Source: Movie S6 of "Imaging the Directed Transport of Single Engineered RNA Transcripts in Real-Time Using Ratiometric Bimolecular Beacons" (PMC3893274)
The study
The authors use ratiometric bimolecular beacons (RBMBs), synthetic oligonucleotide probes whose reporter dye is quenched until they bind their target RNA, to film single engineered RNA transcripts in living cells and analyse their motion.

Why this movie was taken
It is an example of a single transcript followed over time. Human fibrosarcoma HT1080 cells stably express GFP RNA with 96 tandem repeats of the RBMB target site in the 3′-untranslated region. RBMBs were delivered by microporation, and cells were typically imaged 1 to 2 h after seeding, at 37°C. The grey image is wide-field fluorescence, by the methods the CF640R reporter dye; each discrete bright spot is taken as one RNA transcript, with many RBMBs bound. The blue line is the computed track of one transcript, laid over the cell image. Single panel, 47 frames about 0.28 s apart, printed clock 0.00 to 12.88 s. Scale bar 10 µm. The dark round areas are not identified by the paper.

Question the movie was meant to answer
How does the tracked RNA transcript move through the cell, and does its type of motion stay the same over time?

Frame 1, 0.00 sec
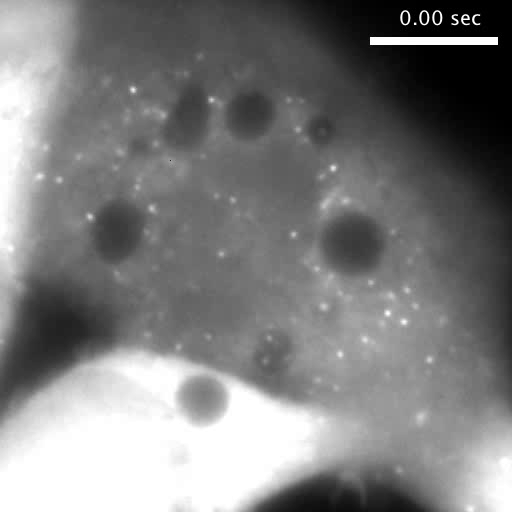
The system is the cytoplasm of a living HT1080 cell and the GFP transcripts it carries. Each transcript has 96 target sites in its 3′-untranslated region, so many RBMBs can light up on one RNA, and it should stand out as a spot against the dimmer haze, probably from unbound probe with residual fluorescence plus out-of-focus light. In other cells, mRNAs travel packaged with proteins: they mostly diffuse through a crowded, cytoskeleton-filled cytoplasm, may be confined or tethered, and occasionally are carried by motors along microtubules or actin. Following one RNA tests which of these applies, and whether it can switch between them within seconds.

At this moment the cell holds dozens of separate spots, dense in the cytoplasm around and beyond the dark bodies and sparse in a smoother central region, which could be the nucleus, although no nuclear marker confirms this. The spots differ in brightness, probably through focal depth and the number of bound probes. The dark bodies, roughly 2 to 5 µm across, hold little probe signal and may be vacuoles or droplets that RNAs must go around. Much brighter neighbouring cells suggest uneven probe uptake or cell thickness. No track is drawn yet, so nothing about motion can be read.

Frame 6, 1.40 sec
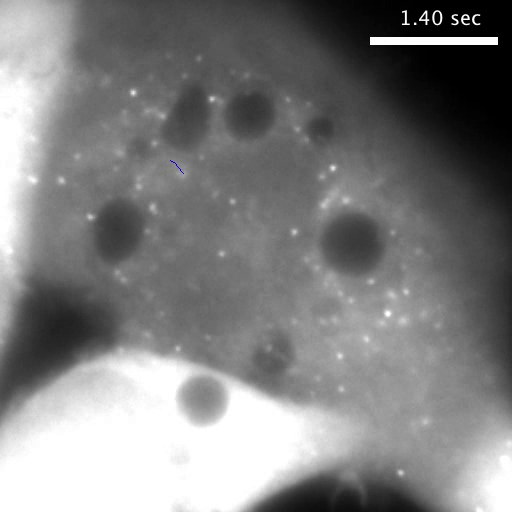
The tracked transcript is making a directed-looking run. In 1.4 s it travels about 1.5 µm from beside the elongated dark body toward the smoother central region, along a gently bent path with little doubling back. That averages about 1 µm/s, although the steps are uneven: an early advance of about 0.5 µm, then shorter steps of roughly 0.2 to 0.4 µm that keep going forward.

This speed and persistence fit a motor pulling the RNA and its proteins along a microtubule, as known for mRNAs in other cells. If the central region is the nucleus, an inward run might suggest dynein. However, five steps are few, and free diffusion could cover this distance, though it would less often go so straight.

Cell drift is not the cause, because several other transcripts, including those in the central region and a bright one beyond the large dark body, barely move and are perhaps tethered or confined. A few others fade within a second, probably by leaving the focal plane.

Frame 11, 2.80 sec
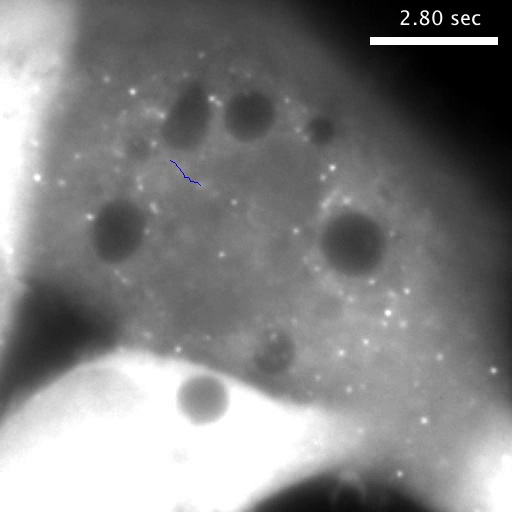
The tracked transcript keeps travelling the same way, which strengthens the case for motor-driven transport. It gains another 1.6 µm or so in 1.4 s, putting it about 3 µm from its start with no clear reversal. The RNA slows to short steps until about 1.96 s, then speeds up as its path zigzags and bends to a shallower angle. A motor complex might pause and re-engage, or follow a curved or crossing microtubule.

The spot also dims to roughly a third of its early brightness, least around 2.24 s, probably because the RNA changes depth as it travels. The kinks come while it is faintest, so poorer localization may make them. Another faint RNA sits about 1 µm ahead at 1.96 to 2.24 s and the two blur together from 2.52 s, so the RNA's identity is least certain here, although one continuous line of motion runs through.

The bright transcript beyond the large dark body and those in the central region stay within a fraction of a micrometre, as expected for tethering or tight confinement. Toward the cell's far margin, one transcript sharpens and others appear by 2.24 s and persist, probably by moving into focus rather than by new probe binding.

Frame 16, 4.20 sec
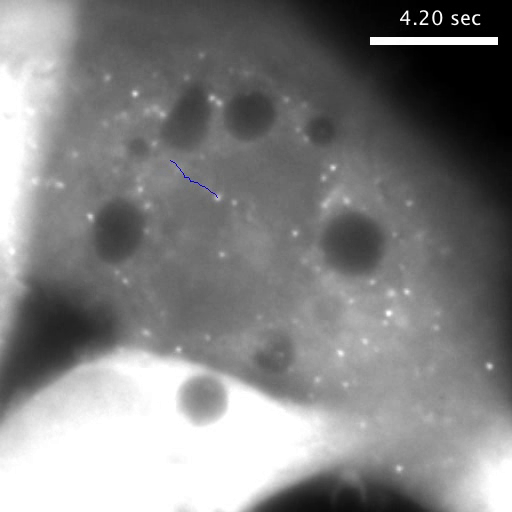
The tracked transcript is still being carried the same way, and this is its steadiest stretch so far. It advances another 1.6 µm or so in 1.4 s, about 1.2 µm/s, with no clear reversal. It is now about 4.7 µm from its start. Diffusion becomes harder to accept with each such step, so sustained pulling along one microtubule is the likeliest explanation, although no filament or motor is labelled.

Its spot brightens again, so the RNA probably returned toward the focal plane. From about 3.6 s, however, it runs over a faint transcript that had hardly moved and adds that RNA's light to its own. It is now over the edge of the smoother central region. If that is the nucleus, the RNA is probably in the thin cytoplasm above or below it, since microtubules are not found inside interphase nuclei; wide-field imaging cannot show which.

Transcripts just ahead and deeper in this region barely move, so directed motion belongs to this RNA rather than to flowing cytoplasm. Toward the far margin, two RNAs wander slightly and fade, probably by diffusing out of focus.

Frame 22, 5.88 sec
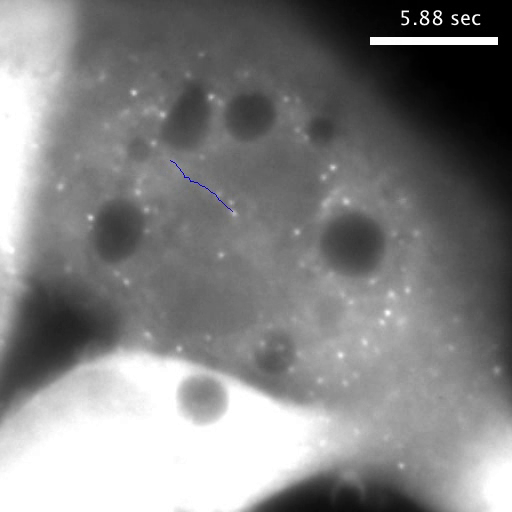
The tracked transcript is still under directed transport, but its pace now varies. It gains another 1.6 µm or so in 1.68 s, roughly 1 µm/s, and ends over 6 µm from its start with no clear reversal. It advances more slowly until about 5.04 s, then takes longer steps. The motor may have met resistance or briefly let go without the RNA losing its heading. The path also bends more steeply, as a curved microtubule or a change of track would produce.

By about 4.8 s it has left behind the faint transcript it overlapped, which remains near its old place. At about 5.3 s it passes within about 0.5 µm of a second, brighter transcript that shifts by only a few tenths of a micrometre. RNAs in nearly the same projected position thus behave differently, which argues that each RNA's attachments, rather than local flow, set its motion, unless they lie at different depths.

The bright transcript beyond the large dark body also stays put. Near the far margin, a bright RNA shifts outward by about 0.6 µm and dims from around 5.04 s, probably leaving focus; whether it diffused or was carried is unclear.

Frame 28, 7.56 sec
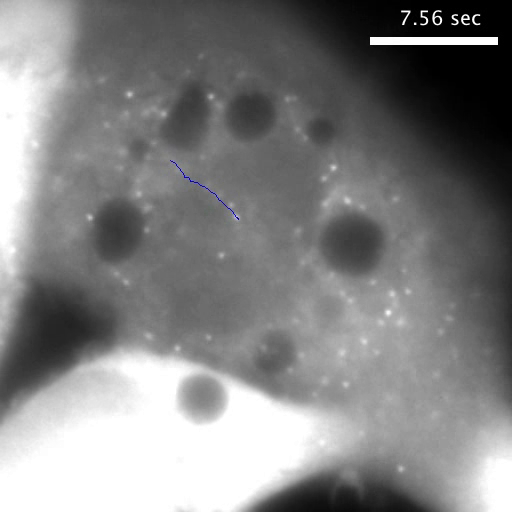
The tracked transcript's long run slows, stops and then turns back slightly. The RNA gains about 0.6 µm between 5.88 and 7.0 s, in shrinking steps, and reaches its farthest point about 7 µm from its start. By 7.56 s it has slipped back about 0.3 µm along nearly the same line, so the drawn track doubles over itself near its end. Its spot stays about as bright as during the previous second, although the line now covers part of it.

The motor may have paused at an obstacle or microtubule crossing and yielded to an opposing motor, or let go and allowed the RNA to recoil or diffuse. In reconstituted transport, vesicles carrying both dynein and kinesin stall and reverse without any regulator (PMC10662051), so a reversal alone does not show release. A few small steps cannot separate these. This is the strongest hint so far that its motion type can change.

The bright transcript beyond the large dark body remains in place, and the neighbour passed earlier shifts only slightly, so the slowing is not cell-wide. Toward the far margin, faint RNAs appear by 7.00 s and persist while another blurs out at the end, consistent with movement through the focal plane.

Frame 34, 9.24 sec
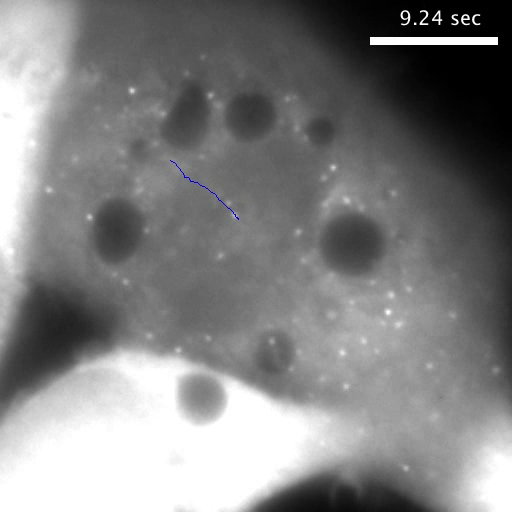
The tracked transcript's run has given way to a short backward slip and then a hold. The track shows no added length because the RNA is retracing its own line: the spot sits about 0.3 µm behind its farthest point at the start of this interval and nearly 0.5 µm behind at the end. Its steps shrink as it goes, and from about 8.7 s it scarcely moves. At its earlier pace it would have travelled about 1.7 µm.

This supports a switch from directed motion to confinement. The backward shift could be an opposing motor, a weak elastic pull on a stalled complex, or a slip after release and capture by cytoskeleton or another structure. The RNA remains bright beneath the drawn line, so loss of focus does not explain the stop. The hold is still only about half a second long, and a longer one is needed.

Other RNAs remain mobile: from about 8.40 s some sharpen toward the far margin, probably entering focus, while the bright one beyond the large dark body stays put. Another lies over a smaller dark body, probably in cytoplasm above or below it.

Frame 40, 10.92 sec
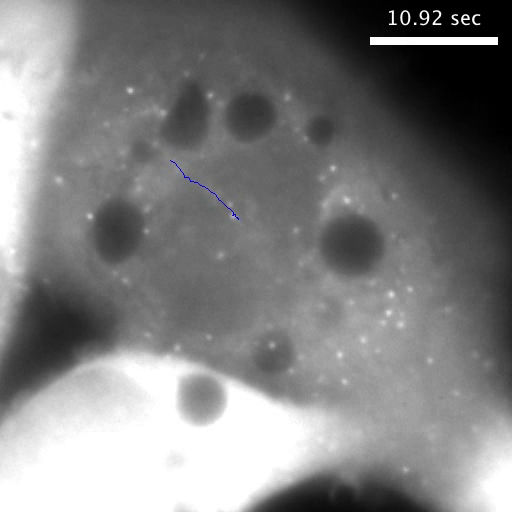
The tracked transcript is being held in place, and the case for a switch out of directed transport is stronger. The spot stays about half a micrometre behind its farthest point and shifts by only about 0.15 µm in 1.68 s, in steps of a few hundredths of a micrometre, time in which its earlier pace would have carried it about 1.7 µm. The track now leaves the line of the run and begins a small side tangle there. The spot is still bright.

Free diffusion would probably have spread it further: β-actin mRNAs in fibroblasts move at about 0.1 µm²/s even in their slower state (PMC4764586), enough for roughly 0.8 µm in this time. Confinement or tethering therefore fits best. A motor complex stalled on its microtubule, or a released RNA caught in the cytoskeletal mesh, could both do this; in other cells, paused vesicles can stay engaged with their motors (PMC12937800). Steps this small are close to localization error.

The cluster of bright transcripts beyond the large dark body also holds its position, showing similar restriction elsewhere. Nearer the margin, other RNAs fade, probably by leaving focus.

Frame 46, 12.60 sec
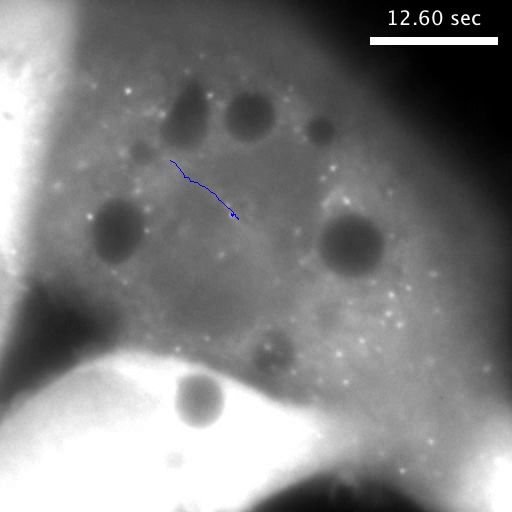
The tracked transcript remains confined, so its motion has distinct phases: about 7 s of mostly directed travel over some 7 µm, a backward slip of about half a micrometre by roughly 8.7 s, then nearly 4 s of being held. Over this interval its track only thickens the small tangle, now 0.6 to 0.7 µm behind the farthest point. The RNA creeps by at most about 0.2 µm and neither resumes its run nor heads back along it. Even slow free diffusion would probably have spread it further by now, so the earlier slowdowns look like brief interruptions, while this is probably a real change of state. The RNA-protein complex may have left its motor and been caught by the cytoskeleton or another structure, or may still be attached to a stalled motor; the track cannot tell these apart.

The bright cluster beyond the large dark body is also still restricted. Near the far margin, one RNA sharpens by 12.04 s and fades as another sharpens about 1 µm away by 12.60 s; either one RNA moved quickly or two crossed the focal plane.

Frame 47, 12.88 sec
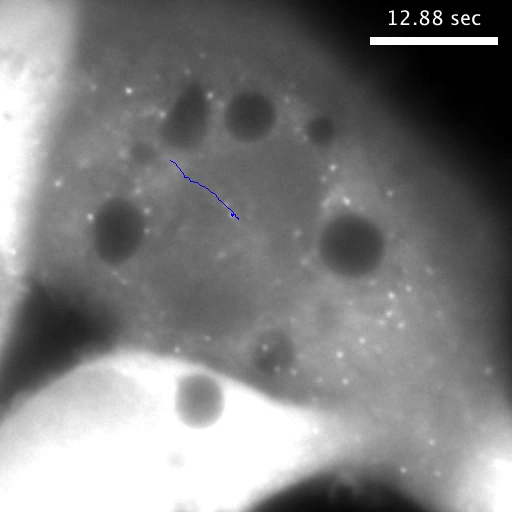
The tracked transcript is still confined in this last 0.28 s step: its track gains no visible length, and the small tangle stays 0.6 to 0.7 µm behind the farthest point. One step adds little, but it brings the hold to about 4 s, after a slip back from the farthest point at about 7 s. The movie's answer is therefore that this RNA's type of motion changed, from a mostly directed run of about 7 µm at roughly 1 µm/s to restricted motion.

Motor transport followed by stalling, reversal or capture remains the likeliest cause, but no motor or filament is labelled. One transcript with one switch cannot show how common such changes are, or whether the run would have resumed.

The bright cluster beyond the large dark body holds its arrangement, while an RNA near its outer edge shifts by about 0.4 µm and dims. Another RNA, near the opposite margin, brightens again after dimming one step earlier, probably by moving slightly in and out of focus. Restricted and more mobile RNAs thus coexist in the same cytoplasm.

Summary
HT1080 cells carry GFP transcripts that bind many RBMBs in their 3′-untranslated region, so single RNAs stand out in a crowded cytoplasm. In other cells, such RNAs travel with proteins and diffuse, become tethered or ride motors. The tracked transcript first made a directed-looking run: about 3 µm by 2.80 s and 7 µm by 7.0 s, at roughly 1 µm/s until it slowed from about 6.2 s. It moved from beside the elongated dark body over the smoother central region, possibly above or below the nucleus, and dimmed then brightened on the way, probably as its depth changed. Slowdowns and bends interrupted the run without a clear reversal. From about 7.3 to 8.7 s it slipped back roughly half a micrometre along its own path, then stayed within about 0.3 µm until 12.88 s. Motor transport followed by stalling, reversal, release or capture is the likeliest sequence. Meanwhile, many other transcripts stayed within a fraction of a micrometre, including ones it passed, so cell drift or bulk flow cannot explain the run.

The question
The transcript's motion did not stay the same: it travelled in a largely persistent direction, then became confined. The movie answers this clearly for the visible path of this one RNA. The run shows in the track's growth from 0.00 to about 7.0 s; the switch shows between about 7.0 and 8.7 s, when the spot backs up beneath the drawn line; and the confinement shows from then on, as the track only forms and thickens a small tangle. The cause is answered only partly, because no motor or filament is labelled. The spot stays bright in the hold but the line covers part of it, and localization error adds jitter, so confinement, tethering and very slow diffusion are not fully separated. Around 2 to 3 s the spot is faint and blurs with another RNA, which makes identity least certain there. Whether other transcripts switch this way cannot be judged.

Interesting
1. The transcript settles 0.5 to 0.7 µm behind its farthest point, with most of the return made in little more than a second. This could be an opposing motor, elastic recoil or a slip after release. Vesicles bearing dynein and kinesin reverse without regulators in a reconstituted system (PMC10662051). I am fairly sure of the offset, less of its cause. Faster imaging with labelled microtubules, plus dynein or kinesin inhibition, could separate these.

2. It passes within about 0.5 µm of a transcript that moves only a few tenths of a micrometre at a time, then settles about 1 µm from it. Both may meet a shared obstacle or anchoring site, such as ER or dense cytoskeleton near the nucleus. Coincidence is quite possible, and wide-field imaging hides depth. Three-dimensional tracking with nuclear, ER and filament markers, over many stalls, would test it.

3. The bright cluster beyond the large dark body largely keeps its arrangement for nearly 13 s. This suggests local tethering or a dense mesh, perhaps linked to translation: in fibroblasts, puromycin makes β-actin mRNAs move faster (PMC4764586). I am confident of the restricted motion, but the translation link here is a guess. Puromycin, or actin and microtubule disruption, should loosen the cluster if these hold it.

